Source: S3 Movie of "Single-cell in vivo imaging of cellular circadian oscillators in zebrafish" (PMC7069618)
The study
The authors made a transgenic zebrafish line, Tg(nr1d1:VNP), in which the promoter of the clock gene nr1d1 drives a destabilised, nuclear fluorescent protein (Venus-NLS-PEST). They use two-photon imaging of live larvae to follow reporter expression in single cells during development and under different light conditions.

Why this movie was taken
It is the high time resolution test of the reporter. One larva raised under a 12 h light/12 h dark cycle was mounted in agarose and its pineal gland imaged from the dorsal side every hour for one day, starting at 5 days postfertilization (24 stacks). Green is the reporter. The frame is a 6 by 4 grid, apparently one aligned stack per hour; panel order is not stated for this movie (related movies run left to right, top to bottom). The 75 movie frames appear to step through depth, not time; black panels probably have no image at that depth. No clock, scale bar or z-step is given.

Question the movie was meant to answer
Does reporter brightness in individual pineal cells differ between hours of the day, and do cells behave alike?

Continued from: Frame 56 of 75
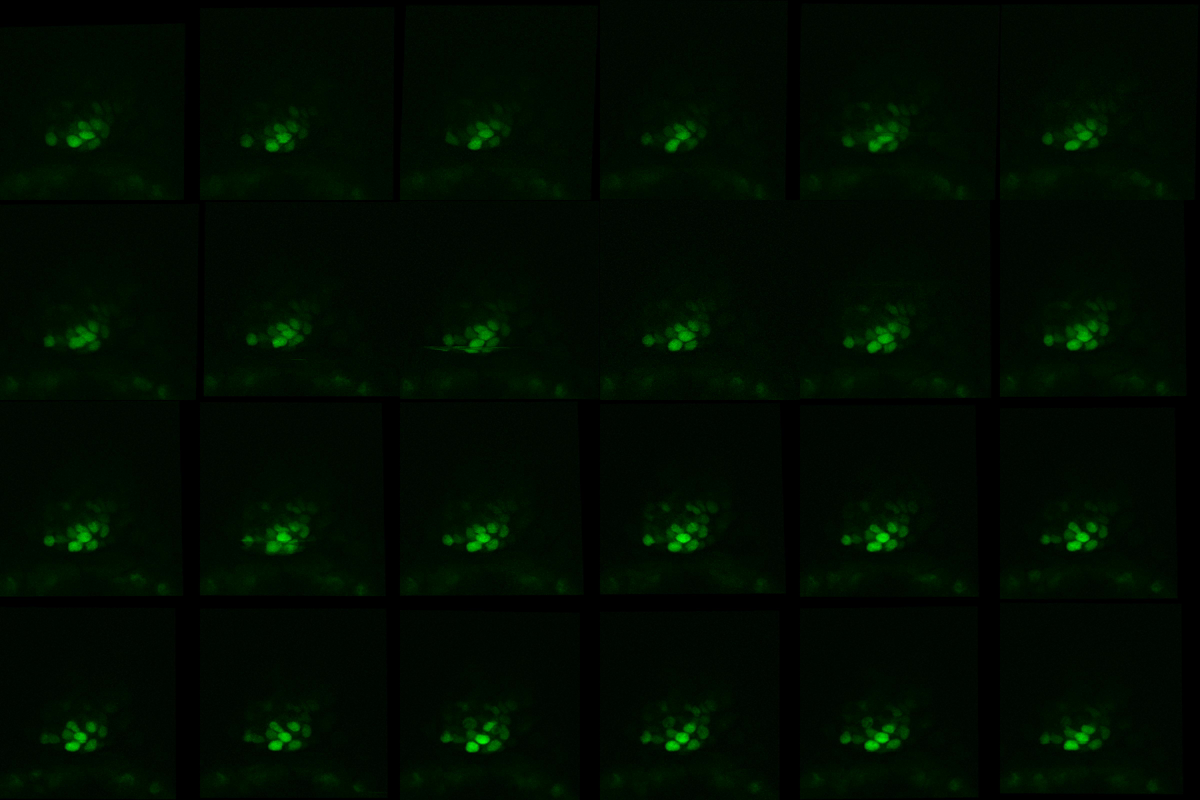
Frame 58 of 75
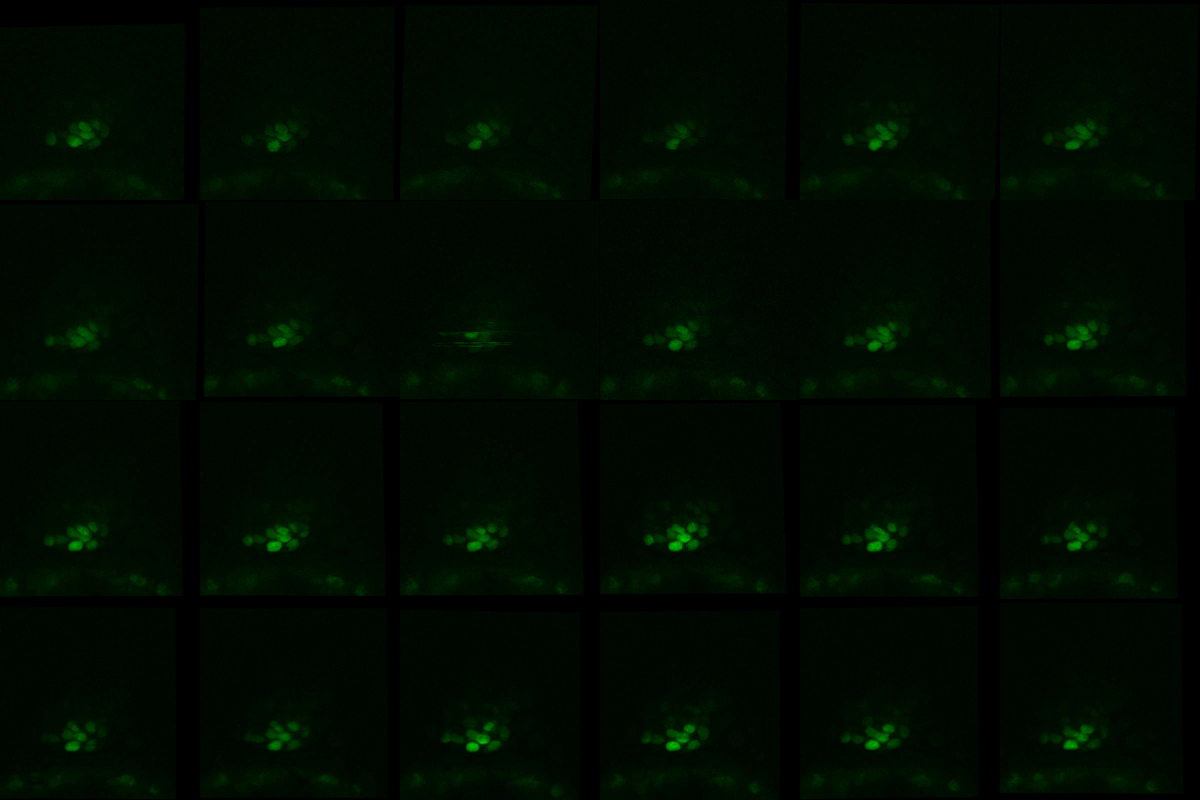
The pineal's deepest reporter-positive cells are now giving out as the section nears the lower face of the gland. The remaining rim haze has almost gone, the basal cluster dims at nearly every hour, and the separate corner nucleus weakens with it. Because this loss is shared across the day, it again marks anatomy, not nr1d1 repression.

The strong inner cell has lost its lead to a rounded nucleus at the cluster's outer edge, most clearly in the third row. That reversal resembles the ranking seen two planes earlier in several top-row panels, so ranking cells by one plane is unreliable here: many upper-row stacks now run one to four planes ahead of the lower ones, although they matched well in the middle of the gland. Adjacent bottom-row hours diverge too: the first two panels fade sharply while the third stays bright, as uneven depth would produce. The hourly difference in the inner cell does not rest on this plane, because its brightest plane was already passed at every hour.

One second-row panel is badly streaked, probably by larval movement, and cannot be compared.

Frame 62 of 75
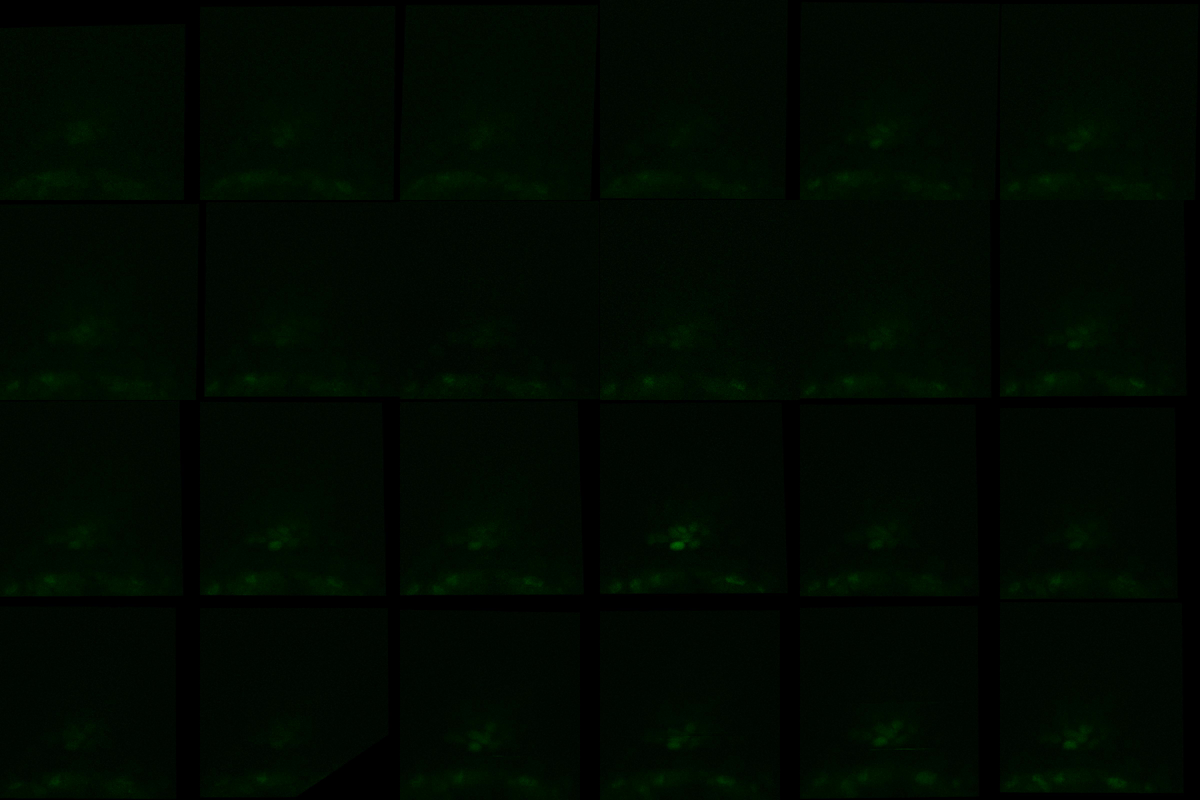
The pineal's reporter-positive cell mass ends here. The basal cluster, the last group of Venus-filled nuclei, fades over four planes to a haze at most hours, and no new nuclei emerge beneath it. Tissue beyond the gland's base stays visible, with compact spots in several panels, so general signal loss with depth is not the whole explanation. Some spots could be low-expressing brain cells, though autofluorescence remains possible. This tissue changes only slightly in brightness between rows, much less than the pineal nuclei did, which argues that the pineal rise is not mainly a change in excitation or light collection.

The hours lose the cluster at different depths. The third row's fourth panel still shows its rosette while the next two have nearly lost theirs, although those panels had comparable rosettes a few planes earlier. Depth offset explains this better than an abrupt nr1d1 change. A missing corner in the second bottom-row panel suggests that stack was tilted during alignment. The last two top-row panels also outlast several lower-row ones in this plane; that is offset too, since at their brightest planes most pineal nuclei were dimmer throughout the top row.

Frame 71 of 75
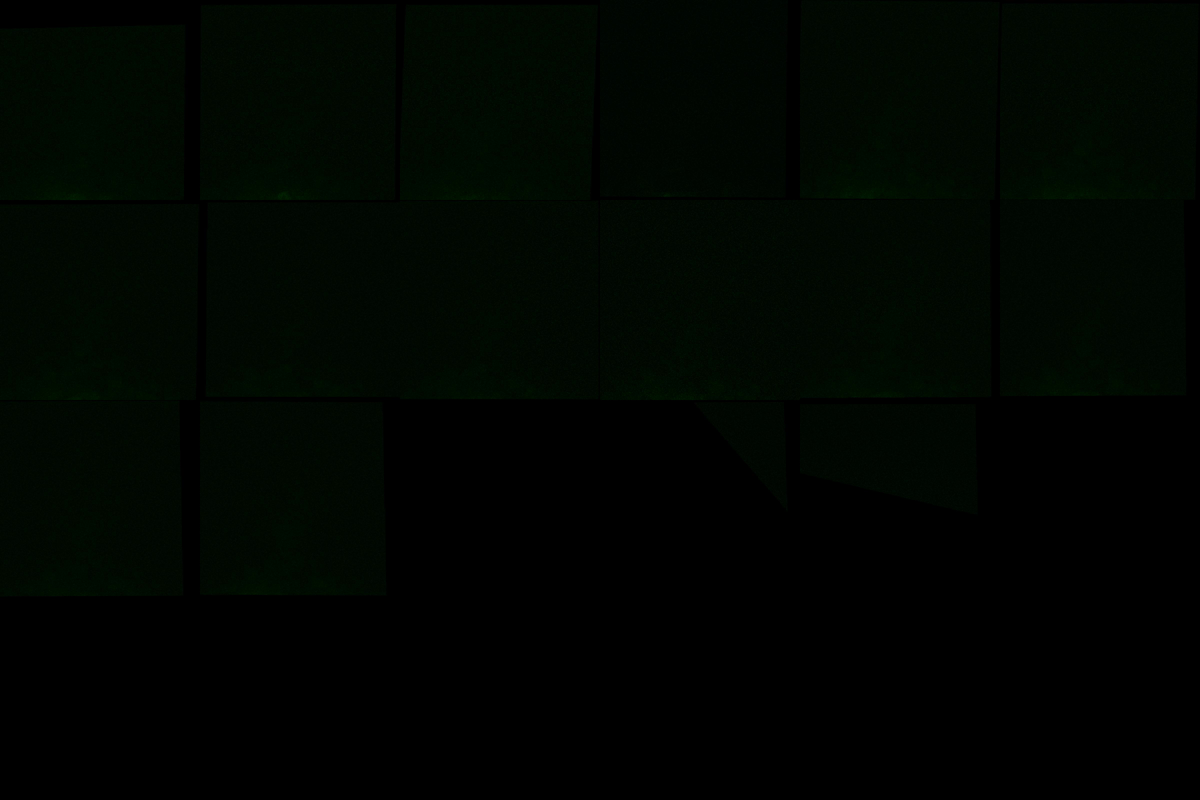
The pineal's reporter-positive cells are now behind us: the last basal nuclei blurred away within a few planes, and none replace them beneath. The tissue beyond the gland's base lasted slightly longer, then also faded to a thin glow. With both gone, poorer light collection at depth could hide weak cells, so darkness here cannot exclude nr1d1 promoter activity in deeper brain. A very faint haze below the gland persists at some hours. Scattered light or autofluorescence is likelier than pineal axons, since Venus is kept in nuclei.

The stacks are running out from the last panels toward the first, with the whole bottom row gone and most of the third row gone or cut along slants, though neighbouring panels end irregularly. The earliest panels also entered the tissue last at the top of the stack. Such a steady drift and tilt of the larva supports panels running in time order, and so does the smooth climb of pineal brightness from panel to panel. These losses themselves carry no clock information. Differences in level between cells and a broadly shared rise over the day are both well supported; a full cycle is not shown.

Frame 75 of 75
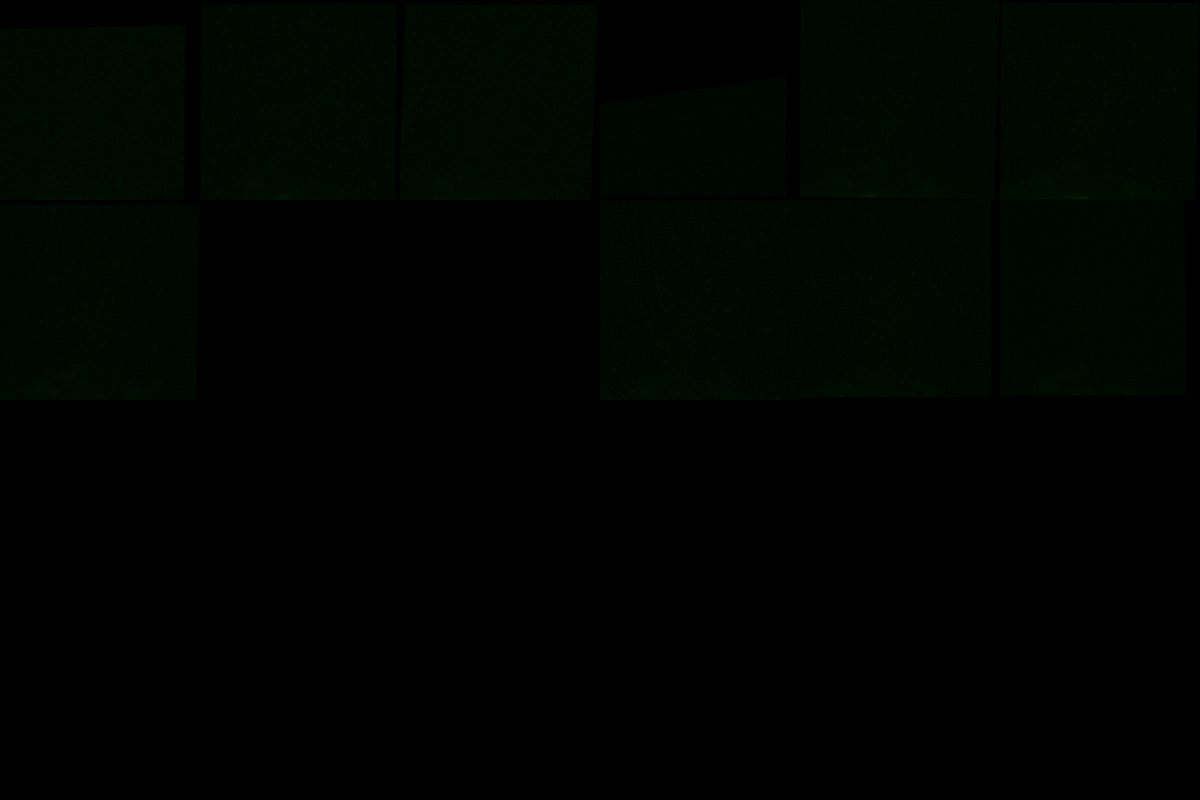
The pineal's clock cells stay out of view, and no Venus-filled nucleus appears in these last planes. The faint haze below the gland thins further. Only a weak glow remains at the image edge beyond the gland's base, with a small bright patch at a few top-row hours that is too incomplete to identify as cells. The remaining stacks end irregularly: one second-row stack, then the last of the third row, then another second-row stack, while one top-row stack is cut along a slant. This is drift and tilt, not biology.

The movie as a whole shows that pineal cells differ in reporter level, probably reflecting nr1d1 promoter strength or cell type. Compared at its brightest plane at each hour, a typical nucleus is about 1.5-fold brighter in the last six panels than in the first six, with a low start, a climb through the second row and a plateau later. Most cells join this rise, but by different amounts: some barely change and some more than double. A few decline again in the last row while others are still rising, so the time courses are not identical. With the panels in time order, the first and last hours lie near the same clock phase yet differ strongly, so developmental increase probably adds to any rhythm. A second cycle would be needed to separate them and to measure phase.

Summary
The zebrafish pineal contains its own clock. From other work, its photoreceptors sense light, and CLOCK/BMAL drives nr1d1, whose Rev-erb product represses bmal1. Here the nr1d1 promoter drives short-lived nuclear Venus, so brightness reports recent promoter activity with some lag.

The frames step down through the gland, while the 24 panels hold the hourly stacks from one day starting at 5 dpf. With no clock shown, no event can be given an hour of the day. Brightness and stack drift change smoothly in reading order, so the panels very probably run in time order. Only overlying tissue appears in frames 1–13. Nuclei emerge around frames 19–23 and form a rosette by frame 26. Many separate nuclei, probably in an epithelium, fill the gland around frames 36–46. The gland then tapers to a basal cluster (frames 50–58), which fades by frame 62. These appearances and losses are anatomy, not gene regulation. Cells keep recognisable positions across panels, so individual nuclei can be followed through their full depth.

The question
Brightness of individual nuclei does differ between hours. Measured at each nucleus's brightest plane, 72 pineal nuclei are typically about 1.5-fold brighter in the last six panels than in the first six: low for the first four or so panels, climbing to about the seventeenth, then level. Nuclei such as the edge nucleus (frame 28) and the inner basal nucleus (frame 54) peak at nearly the same depth in all panels, so focus does not explain this. Most tissue outside the gland changes much less (roughly 1.0–1.2-fold in the regions compared), so excitation or light loss is not the main cause.

Cells do not behave quite alike. Most share the rise, but the middle half of cells gain 1.4- to 1.75-fold, a few hardly change and some more than double; these differences repeat between alternate hours. Bright narrow-end nuclei, such as the compact group (frame 41), start high and gain only about 1.2- to 1.5-fold, and the display is not saturated. Timing also varies: the inner basal nucleus stays level for about twelve panels and then steps up, while a basal-rim nucleus (frame 49) climbs early; about a tenth of cells decline in the last row while half still rise. This suggests, but does not prove, differences in phase.

One day does not show a full cycle. The first and last hours lie near the same clock phase yet differ strongly, so developmental increase probably adds to the rhythm. Other larvae of this line support both parts: over one day in LD two show a rise and a fall, and from 3.5 to 6.5 dpf another brightens overall.

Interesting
1. High-expressing nuclei sit in small adjacent groups (compact group, frame 42; flank pair, frame 44), closer together than chance would place the twelve brightest. They could be one photoreceptor type or related cells. Other work finds that sister pineal photoreceptors usually start BMP signalling at different times and so tend toward different subtypes (PMC6372210), so sisterhood alone would not predict equal levels. The grouping is well supported, its cause a guess. Lineage tracing and crosses to photoreceptor-subtype and projection-neuron markers would test this.

2. Nuclei surround dark pockets at nearly every hour (frames 36, 42 and 50). These are probably not mainly an open lumen: in another larva of this line carrying aanat2:mRFP, most of the Venus-dark space inside the gland contains that marker, as expected for cytoplasm and processes of melatonin-producing cells, with a few unlabelled cell-sized holes. A small lumen is still possible, since photoreceptors face one in other teleosts (PMC13243063). Membrane, tight-junction and outer-segment labels would show it.

3. Compact bodies outside the gland, some ring-like, recur in the superficial planes at many hours (frame 26). They might be skin or brain-covering cells with active nr1d1 promoters, hinting at clocks beyond the pineal. They change much less over the day than pineal nuclei after the first row, and autofluorescence is possible. Non-transgenic siblings, spectral imaging and nr1d1 in situ hybridisation would test their identity; depth-matched traces over two or more days would test for rhythm.

